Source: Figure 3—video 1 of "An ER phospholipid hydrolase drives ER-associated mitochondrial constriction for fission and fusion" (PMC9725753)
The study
The authors ask how the endoplasmic reticulum (ER) influences mitochondrial fission and fusion in cultured human cells. They deplete the ER membrane protein ABHD16A with siRNA, or deplete it and add it back, and follow mitochondria in living cells.

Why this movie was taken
It is the control condition (non-targeting siRNA) of the fission and fusion assay in U-2 OS cells. The outer mitochondrial membrane is labelled with mMAPLE-OMP25, a photoconvertible protein that fluoresces green until 405 nm light converts it to red. Green is the native form; magenta is the photoconverted form. Single mitochondria are converted in a small region, and mixing or separation of the converted signal is used to score events. One panel, Zeiss LSM 880 confocal with Airyscan detector; the methods give 5 s intervals over 5 min. No clock or scale bar is visible in the two frames seen. The first has no obvious magenta, so the file may include time before photoconversion; this is not stated.

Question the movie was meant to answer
In a control cell, does the photoconverted label move between mitochondria or become separated over 5 min, and if so, where and how often?

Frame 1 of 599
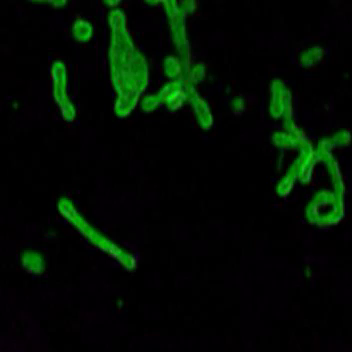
These mitochondria in a control U-2 OS cell carry mMAPLE-OMP25 in their outer membranes, so each organelle shows as an outlined tube with a dimmer core. Mitochondria normally exchange material and divide. In mammalian cells, mitofusins join outer membranes, OPA1 then joins the inner ones, and Drp1 constricts and cuts tubules, often where the ER crosses them. The ER is unlabelled here, so its contribution cannot be seen. Because the tagged protein is anchored in the outer membrane but can diffuse within it, converted label should spread through any membrane that is continuous and stop at a gap. Its arrival in an unconverted neighbour would report outer membrane fusion, though not fusion of the inner membranes.

At this point the population is still in the native form, with no distinct converted mitochondrion, so this is probably the state before photoconversion. The mitochondria are a mixture of isolated rods, small round bodies, one broad swollen or flattened organelle, and two branched clusters, one including a tubule that curls into a loop. The isolated rods look like separate compartments, but within the clusters touching or overlapping tubules cannot be told from fused ones. Converting a single mitochondrion would test that connectivity. No fission or fusion can be scored yet.

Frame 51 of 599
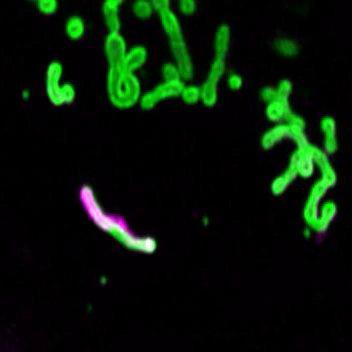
Photoconversion has now marked one mitochondrion strongly and a few others faintly. The isolated rod carries abundant converted mMAPLE-OMP25 along with native protein, confirming that the earlier frames preceded conversion. Converted label runs most of the rod's length, as expected for protein diffusing in a continuous outer membrane. The two forms are displaced mid-rod, probably because the rod moved between exposures, so this is not evidence of separate compartments. The branched cluster and the small L-shaped mitochondrion also gain a low level in the same step: their converted-to-native signal rises to about 0.2, against 1.1 in the rod and an unchanged 0.08 in the other mitochondria. Neither touches the rod, so this is probably partial conversion by 405 nm light reaching them, not fusion. It gives a second, fainter tracer.

Before conversion, the branched cluster lost an arm: it swung about its junction, then parted, leaving a gap that persists. This is a candidate fission, perhaps by Drp1, but an arm merely touching the cluster could also have let go. The looped tubule opened into a hook as its end came free. The broad mitochondrion stayed broad until about conversion, then appeared as a narrower, coiled tubule with a side arm. That quick reshaping coincides with a brightness jump, so imaging may have paused or light may have contributed.

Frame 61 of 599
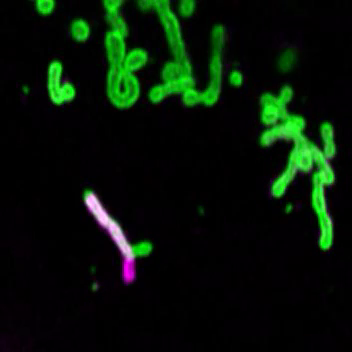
The converted rod is still one compartment: native and converted mMAPLE-OMP25 now overlap along most of it, and no neighbour has gained converted label, so no fusion can be scored. Its lower end seems to split into a native-only stub and a converted-only tip. These are probably the same flexible end caught in two positions as it swung between channel exposures, since two real branches of a continuous outer membrane should share both forms. This supports the earlier reading of the mid-rod offset.

In the branched cluster, the hooked tubule has straightened, perhaps through pulling by motors on microtubules or release of bending. Its upper end now appears to overlap the elbow where it had looked continuous, which could be a tight fold or a new break. Elsewhere, a round mitochondrion and the foot of a neighbouring rod have closed the gap between them. This could be contact or fusion, and neither partner carries converted label to tell which.

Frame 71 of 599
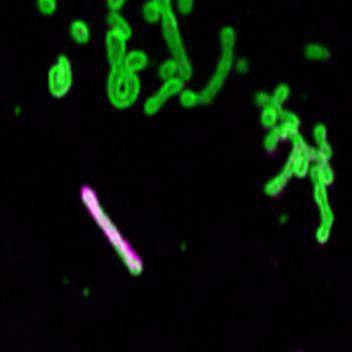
The converted mitochondrion remains a single, undivided compartment. Its forked end has resolved into one straight tube in which native and converted mMAPLE-OMP25 overlap to the tip, leaving only a thin sideways offset. No native-only fragment remains nearby, which supports the earlier reading that the fork was one flexible end caught in two positions. No neighbour has gained converted label, so there is still no scored fusion or fission.

The other mitochondria rearranged more. The small L-shaped mitochondrion folded its foot up against its shaft into a compact curl, probably by bending. Among the central tubules, a short rod that overlapped a round body and a long tubule has pulled clear of the round body, so they were probably only touching or stacked. The round body beside the bent rod stays joined to its foot as the rod swings, which suggests attachment but not necessarily fusion. In the branched cluster, the small separate rod now meets the elbow, a new contact. Both partners already share a similar faint converted level, so label cannot show whether they fused.

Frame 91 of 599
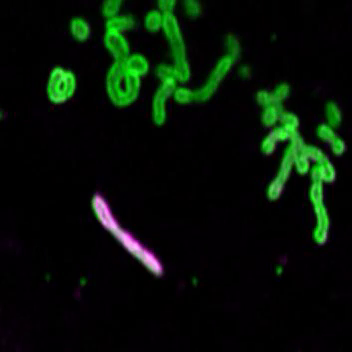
The converted mitochondrion slid sideways and bowed while remaining one compartment. A narrow waist now shows at its bend, with both forms of mMAPLE-OMP25 running through it. This could be early constriction at a future fission site, or simply a kink or a tilt out of focus. No neighbour has gained converted label.

The small rod that met the elbow of the branched cluster has swung away as a separate body, while the elbow persists as a smooth arch. That contact was therefore brief and probably not a stable fusion, although a short-lived one cannot be excluded. A free oval mitochondrion ran steadily toward this rod, turning as it went, probably by motor transport on microtubules, and now lies beside it.

Elsewhere, the curled mitochondrion tightened into a ring whose ends may touch or have fused. The short central rod has swung upright and touches the round body again, so that contact is reversible. The other round body still follows the bent rod's foot, strengthening the case for attachment.

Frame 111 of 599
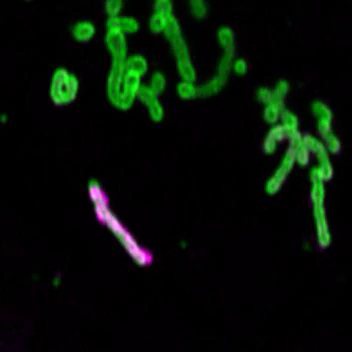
The converted mitochondrion remains one compartment. The waist at its bend was lost before the rod moved again and does not mark a cut now, so it was probably a kink or tilt rather than an early fission site. The single-form patches at its ends and bend again fit movement between exposures. The cluster and the ring carry only the faint converted label they had from the conversion step, and neither touched the rod, so this is not evidence of transfer.

The short central mitochondria changed partners. Together they left the foot of the long tubule, then reoriented into a Y whose arm meets the looped tubule. Motor pulling or ER-linked movement could drive this, but the Y may be crossing tubules rather than a true branch. The long tubule's foot now meets the round body.

The oval mitochondrion and the small rod first touched, then aligned into one winding outline, the best candidate fusion so far. The label can test this pair: the rod carries faint converted mMAPLE-OMP25, about 0.3 relative to native, while the oval has the native-only value of about 0.09. The oval's far half is still near that native-only level, so membrane continuity is not yet shown.

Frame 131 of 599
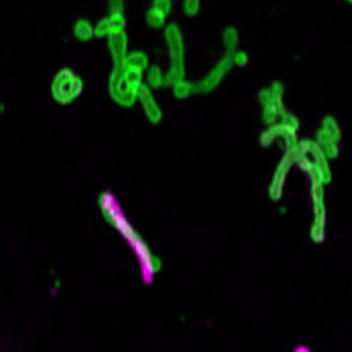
The oval mitochondrion and the small rod now share label, the first evidence here for outer membrane fusion. Within about 5-15 s of joining, converted mMAPLE-OMP25 in the oval's end rises from the native-only level, about 0.09 relative to native, to between 0.16 and 0.2, while the rod's falls from about 0.3 to 0.2-0.26. Nearby native-only mitochondria do not change. Diffusion through a continuous outer membrane, probably joined by mitofusins, explains this best. The signal is faint and the pair lies near the branched cluster, so confidence is moderate. The pair has folded into a lobed clump.

The strongly converted mitochondrion keeps moving as a single flexible compartment. It straightens its bend into a smooth arc with no waist, further evidence against an early fission site there, then swings steeply. The fork at its lower end again fits movement between exposures better than branching. A second strongly converted mitochondrion now shows at the field edge. It probably drifted in from another converted region, since the rod has not divided.

Several contacts prove temporary. The short oval arm left the Y and now lies beside the long tubule's foot, so the Y was touching mitochondria rather than a stable branch. The long tubule's upper end has parted from the mitochondria it overlapped, either by release of contact or by fission. In the branched cluster, the elbow, stub and lower rod now enclose a small loop, by contact or fusion.

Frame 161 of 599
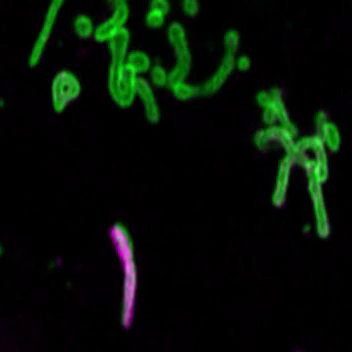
The converted mitochondrion is still one flexible compartment: it swings almost upright and moves away from the cluster with both forms of mMAPLE-OMP25 along its length. The fork at its lower end has resolved into a single tube, supporting motion between exposures over branching. No neighbour has clearly gained label from it. The second converted mitochondrion has left the field or focus.

The pair formed by the oval and the small rod loosens from its clump into an oval with its own outline beside a small rod end. The oval keeps the raised converted level, near 0.2 relative to native and about twice that of native-only mitochondria. Label shared during joining has therefore stayed, which favours an earlier fusion. The separate outlines could mean that fission followed, or that one joined mitochondrion is folded on itself. The ring has extended a tail, so it is probably a curled tubule with at least one free end. A small round body has also parted from the arm of the long curved rod.

Meanwhile, a slender, straight mitochondrion carrying only native label advances tip-first into the field, probably pulled by motors along a microtubule.

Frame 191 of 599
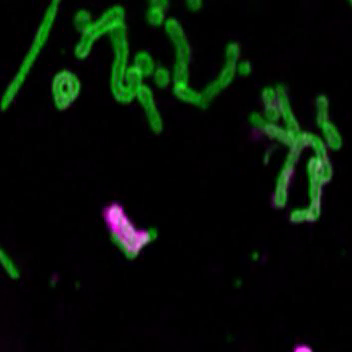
The converted mitochondrion folds up rather than divides. It bends sharply into a zigzag, then into a short, bright V, with no converted fragment left behind. The shorter outline and brighter signal suggest the tube has doubled over or tilted, probably through motor or ER-linked forces acting unevenly along it. The native-only tips and edges again fit fast movement between exposures. No neighbour clearly gains converted label from it; faint specks beside the branched cluster are too weak to count.

In that cluster, the small loop has opened. The lower rod's top let go of the central junction, so that side was probably only a contact, and its foot bent into an L. The oval and small rod now lie end to end, both with raised converted label, as expected if a fused pair is unfolding. Among the central tubules, an upper arm now joins the hooked tubule's top in a continuous-looking bend, a candidate fusion untestable without converted label.

The slender mitochondrion keeps advancing tip-first to the field edge, supporting motor-driven transport, and a second slender mitochondrion enters farther along that edge. Each shows its own free tip, so they are probably separate. The ring's tail has shortened again, and a strongly converted mitochondrion reappears at the field edge. A very thin strand also shows beside the cluster.

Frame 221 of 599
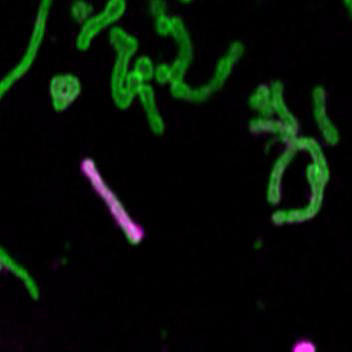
The converted mitochondrion unfolds instead of dividing. Its V opens into a nearly straight tube with a mid-length bulge, probably a leftover fold, and then the bulge smooths away to leave one long rod. Both forms of mMAPLE-OMP25 span it and no converted fragment is left behind, which supports the earlier doubled-over reading. No neighbour clearly gains converted label.

The candidate fusion at the hooked tubule's top has come apart: the upper arm separated fairly abruptly and the gap persists. Either a touching end let go or a brief fusion was followed by fission; without converted label these look alike. In the branched cluster, the lower rod and arch now form one hook-shaped outline with a small stub at the overlap, suggesting side contact or possible fusion. The oval and small rod now form one smooth rod with similar faint converted label, about 0.22-0.25 relative to native, in both halves. Shape and label together support their fusion.

Two round bodies now touch the long tubule, at its top and foot. The first slender mitochondrion runs past the field edge, while the second keeps advancing with a curving leading end, perhaps following a bent microtubule.

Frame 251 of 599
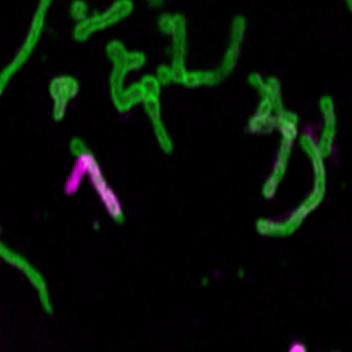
The converted mitochondrion shuttles lengthwise without dividing. It runs tip-first up to the tail of the ring-shaped mitochondrion, then withdraws with its upper end apparently flexed back, probably under motor or ER-linked pulling. The converted-only arm and native-only stubs again fit movement between exposures better than branching or sorting. The ring keeps its faint converted level, about 0.3 relative to native before and after the encounter, so this near contact was not a detectable fusion. Its tail lengthens while its hole closes, consistent with a curled, deformable tubule.

In the branched cluster, the stub on the arch disappears early, leaving one smooth tube from arch to lower rod. That tube then parts from the cluster's junction and moves as a unit. This strengthens the case for fusion between arch and rod, though both already carried similar faint converted label, so label cannot test it; the parting could be fission or release of a contact. The rod formed by the oval and the small rod, now well clear of the cluster, still carries converted label in both halves, so the raised level is not glow from the cluster.

The round bodies still touch the long tubule at both sites. The second slender mitochondrion keeps advancing.

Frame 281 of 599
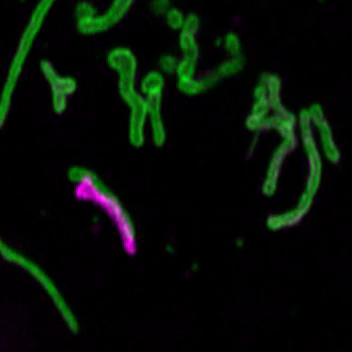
The converted mitochondrion relaxes rather than divides. Its sharp fold opens into a broad arch, then it shifts tip-first as a gentler curve. The native-only upper end and the sideways offset between the two mMAPLE-OMP25 forms again fit movement between exposures. No neighbour clearly gains converted label.

The ring is not closed: it opens into a hook with a free end, then becomes three-armed. It may have unfolded with limbs overlapping, or a new branch may have been drawn out. One arm now points toward the first slender mitochondrion. Similarly, the elbow of the central bent tubule sharpens and extends into a straight leg, probably pulled out by motors, although limbs folding together could look alike. The very thin strand beside the branched cluster lengthens, possibly a motor-pulled membrane tubule, but its origin is unresolved.

The round body at the long tubule's foot lets go early, and the upper one now barely touches, so neither attachment was lasting. The tubule itself becomes wavy, without a clear cut. The second slender mitochondrion keeps advancing.

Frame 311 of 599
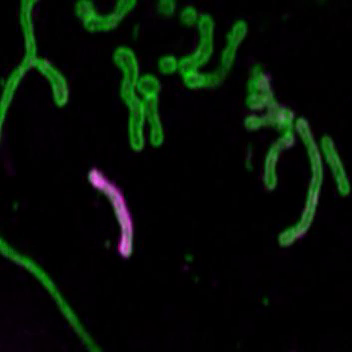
The former ring fuses with the first slender mitochondrion, and the faint converted label supports it. The ring, three-armed at the start, first shrinks to a teardrop with a thin neck that reaches its neighbour's side at about frame 290. The neck then thickens into a full-width arm, and the outlines form a three-way junction that persists. Converted mMAPLE-OMP25 in the former ring falls from about 0.30 relative to native to 0.23 within about 10 s of contact, while in the slender mitochondrion it rises from 0.13 to 0.17; native-only mitochondria stay near 0.12. Label flowing down its gradient through continuous outer membrane, probably joined by mitofusins, explains both changes. Inner membrane fusion is not tested. The partner kinks at this point, suggesting that the two are mechanically coupled.

The strongly converted mitochondrion settles into one smooth curve with both mMAPLE-OMP25 forms along its length. Its native-only end vanishes without leaving a fragment, again supporting movement between exposures. No neighbour clearly gains label from it.

Other contacts stay brief: a round body meets the bent tubule's foot, then lets go, and two rods beside the cluster cross and part with their unequal label unchanged. The thin strand now lies clear of the cluster, so it has detached or was never joined. The second slender mitochondrion's leading tip advances out of the field.

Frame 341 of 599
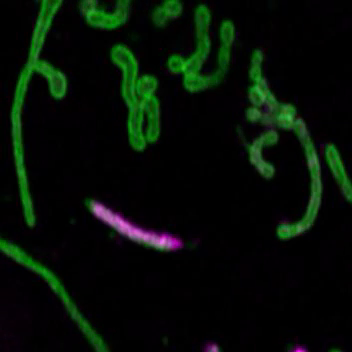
The branched organelle made by the former ring and the first slender mitochondrion evens out its label, as expected of one continuous outer membrane. The side arm's converted mMAPLE-OMP25 keeps falling, to about 0.22 relative to native, and the main tubule holds at 0.17-0.18, above native-only mitochondria near 0.12. The main tubule's lower limb swings into view with a free end and straightens, while the side arm stays attached through this movement. The arm has drawn into a bulb on a narrower neck, which could slow mixing but has not cut it off.

The strongly converted mitochondrion stays a single compartment through another deformation cycle. It straightens, buckles into a zigzag, then swings out as a long shallow arc with both mMAPLE-OMP25 forms along its length. No fragment is left behind, so the kink was not a cut. Its native-only tip and the split outline at the kink again fit movement between exposures. No neighbour clearly gains converted label from it; the converted tips at the field edge probably belong to mitochondria converted elsewhere.

In the branched cluster, the remaining lower rod parts from the junction and curls into a C. It may have been cut or merely released. The cluster's compact upper part extends into a beaded arm, probably by unfolding or pulling. Round bodies continue to change partners.

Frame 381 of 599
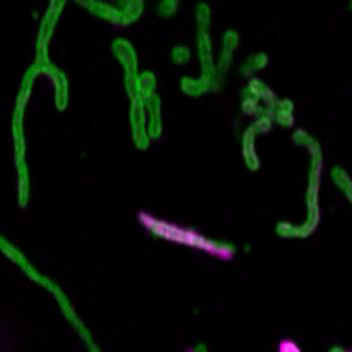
The branched organelle now behaves as one tube in both shape and label. Its side arm loses the bulb and narrow neck and becomes an even tube, while the first slender mitochondrion bends toward it into a smooth three-way branch. The faint converted mMAPLE-OMP25 is nearly level, about 0.18 relative to native across the organelle against 0.12-0.14 in native-only mitochondria, roughly 45 s after contact by the stated 5 s interval. This supports full outer membrane continuity.

The branched cluster comes apart and reconnects. The outer piece of its beaded arm separates early and stays apart, a candidate Drp1 fission or a released contact. The C-shaped rod swings back against the junction, so its earlier release was reversible, and the long curved rod then pulls its upper end away from the cluster. Nearby, a round body leaves the bent tubule.

The strongly converted mitochondrion straightens, then shifts tip-first and swings flatter without dividing. Its two forms separate sideways and then largely overlap again, fitting movement between exposures. The tiny native-only speck near its tip is unlikely to be a cut fragment, which should carry both forms. No neighbour clearly gains converted label from it.

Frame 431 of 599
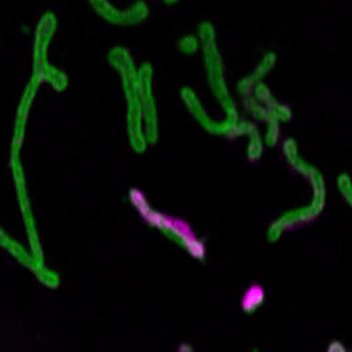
The branched organelle redistributes membrane across its junction. Its lower limb extends as its upper end is drawn into view and the side arm shortens to a stub. Pulling a connected tube along a microtubule could do this, in keeping with the fusion the label already supports. Meanwhile the second slender mitochondrion reverses, its tip withdrawing, and the extending limb meets it near that tip. They stay together, a new contact or candidate fusion. Their faint converted levels are too close to test mixing.

The bent tubule sweeps its curve into the branched cluster and meets the lower rod, which then parts from the cluster and stays with the tubule. The label argues against fusion: the lower rod keeps its faint converted mMAPLE-OMP25, about 0.35 relative to native, while the bent tubule stays at the native-only 0.13. This partner exchange is probably switched contacts. The cluster's separated outer piece touches the cluster again, so its earlier parting was not lasting and is weaker evidence for fission.

The strongly converted mitochondrion bends without dividing; its mid-length split between the two forms again fits movement between exposures. A compact, strongly converted mitochondrion travels in from the edge, so it is not a fragment of the rod. No neighbour clearly gains converted label.

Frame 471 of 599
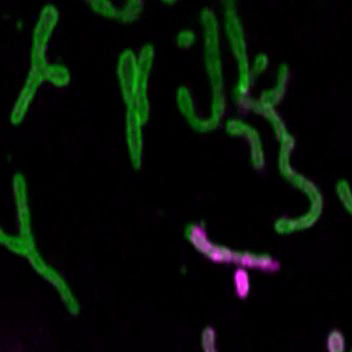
The branched organelle divides, the clearest fission so far. A narrow bend partway along its lower limb becomes a clean gap at about frame 450, and the new ends then recoil or are pulled well apart. The smooth continuity beforehand, and faint converted mMAPLE-OMP25 that had spread along the whole limb, favour Drp1-type scission over release of a contact. This follows the organelle's own fusion by about 80 s at the stated 5 s interval. The upper daughter keeps its side arm. The lower one forms a Y with the second slender mitochondrion, whose tail beyond the junction lengthens, through either fusion or sliding past each other.

The lower rod leaves the bent tubule, which still shows only the native-only level, so that partner exchange was contact alone. The long curved rod's upper end meets the cluster's leg to form one winding outline, a candidate fusion that label cannot test because both carry similar faint label. The cluster also unfolds, and a tapered native-only mitochondrion runs in tip-first to meet it.

The strongly converted rod bends undivided and comes to lie against the compact converted mitochondrion. Their sharp difference in label intensity persists, so contact has not produced detectable mixing.

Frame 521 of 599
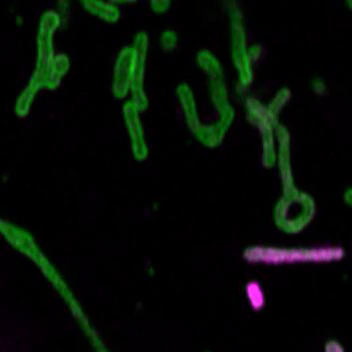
The converted mitochondrion and its compact partner touch for about 15 s by the stated 5 s interval, then separate by about frame 500 with their unequal mMAPLE-OMP25 levels intact: about 2 and 4.5 relative to native. Fusion of their outer membranes should have evened these out, so this was probably contact alone. The rod straightens undivided; its brief forked end again fits movement between exposures.

Beside it, the long curved rod coils its free end back onto its shaft, forming a ring on a stalk that persists. The tip may be fused to the shaft or only touching. By the last frame its upper end looks rounded and separate from the cluster, weakening that candidate fusion. The cluster's upper arm swells at its tip, narrows behind the swelling and releases a small round body. That body carries faint converted label like the arm's, about 0.3 relative to native against 0.13 in a native-only round body nearby, so it was cut from the arm rather than merely passing: a probable peripheral fission.

Centrally, a tapered tubule separates into an oval and a lower rod, by fission or by release of end-to-end contact.

The Y's upper limb shortens into a smooth swelling as its tail extends out of the field. Membrane drawn through a fused junction would explain this, though sliding remains possible.

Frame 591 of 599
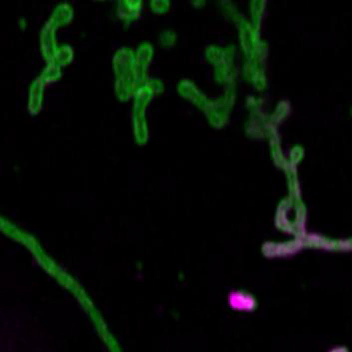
The converted mitochondrion fuses with a neighbour, the strongest label transfer in this movie. The two are still separate at frame 568. By about frame 570 the ring on a stalk has drawn out an arm that meets the side of the rod. Converted mMAPLE-OMP25 in the ring then climbs from 0.38 relative to native to 0.59 and 0.74 over the next two images, about 10 s, while in the rod it falls from 2.0 before contact to 1.1. Diffusion through a newly continuous outer membrane, probably joined by mitofusins, explains both changes. Bleaching is unlikely, because the compact converted mitochondrion stays bright and separate. Inner membrane fusion is not tested.

The lower stalk rises only slightly, from about 0.4 to 0.5. The stalk also meets the cluster's leg, but that cluster already carried faint converted label and changes little, so transfer beyond the stalk is uncertain. The rod's earlier fork resolved into one tube, again fitting movement between exposures.

Centrally, a rod's foot touches the hooked tubule and then lets go, a brief contact. The second slender mitochondrion's swelling smooths into an even tube, supporting continuity through the former Y.

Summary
Mitochondria in this control cell behave as flexible, moving compartments that touch often and join or divide more rarely. Outer membrane fusion lets mMAPLE-OMP25 diffuse from one into another; fission stops that exchange. The file holds 60 different images, each shown for about ten frames, which matches 5 s intervals over 5 min. Conversion falls between the fifth and sixth images; times below assume no pause there.

One rod carried abundant converted label by frame 51. It bent, folded and slid without visibly dividing, and its apparent forks were probably movement between exposures. The branched cluster, a small separate rod and a small ring-forming mitochondrion gained faint label in the same step, probably from partial conversion, and this gave a second tracer. Many contacts proved reversible.

An oval joined the small rod and gained its faint label around frames 110–129. The former ring met a slender mitochondrion at about frame 290; its label fell as its partner's rose, and the two evened out by about frame 380. That branched organelle then divided at about frame 450, probably by Drp1-type fission. The rod touched a compact converted mitochondrion around frames 470–499 without detectable mixing. At about frame 570 the rod met a ring on a stalk, and converted label rose there as it fell in the rod.

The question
This movie answers the question mostly. Converted label moves between mitochondria three times: faintly from the small rod into the oval (about 55–60 s), faintly from the former ring into the slender mitochondrion (contact at about 145 s), and strongly from the rod into the ring on a stalk (contact at about 285 s, shared within 5–10 s). Confidence is highest for the last, good for the second and moderate for the first. Spread into the cluster is uncertain because it already carried faint label. The strongly converted rod never divides. Faint label is separated at the fission near frame 450 (about 225 s), and probably when a small round body with the same faint label leaves the cluster's arm around frames 500–520. Three label-supported fusions in about 4.5 min after conversion, in one small region, cannot give a reliable rate for control cells. Inner membrane fusion is not tested.

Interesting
1. Contact alone does not ensure fusion. The rod and compact mitochondrion touched for about 15 s without mixing, and a native-only bent tubule held a faintly labelled rod for several images without gaining label. The ring's arm met the rod's side and shared label within about 5–10 s. Local mitofusin or ER contact might decide this. I am confident about the different outcomes, but not the cause. Imaging ER and mitofusins together, across many contacts, would test it.

2. Fusion may be followed by fission in the same organelle. The slender mitochondrion that fused with the former ring at about frame 290 lost its lower limb at about 450, roughly 80 s later, perhaps balancing membrane content. Fusion followed by fission is one of several event sequences reported in HeLa and mouse fibroblast cells (PMC3359327). Confidence is good for each event and low for any causal link. Strongly converting one partner beforehand, imaging Drp1, and comparing fission rates with unfused tubules would test it.

3. The broad mitochondrion at frame 1 became a narrow, coiled tubule around photoconversion. This could be natural reshaping or a response to light. The shape change is clear, but its cause is not, and imaging may have paused. Equal 405 nm doses with continuous imaging, beside unexposed controls and a membrane-potential dye, would separate these.

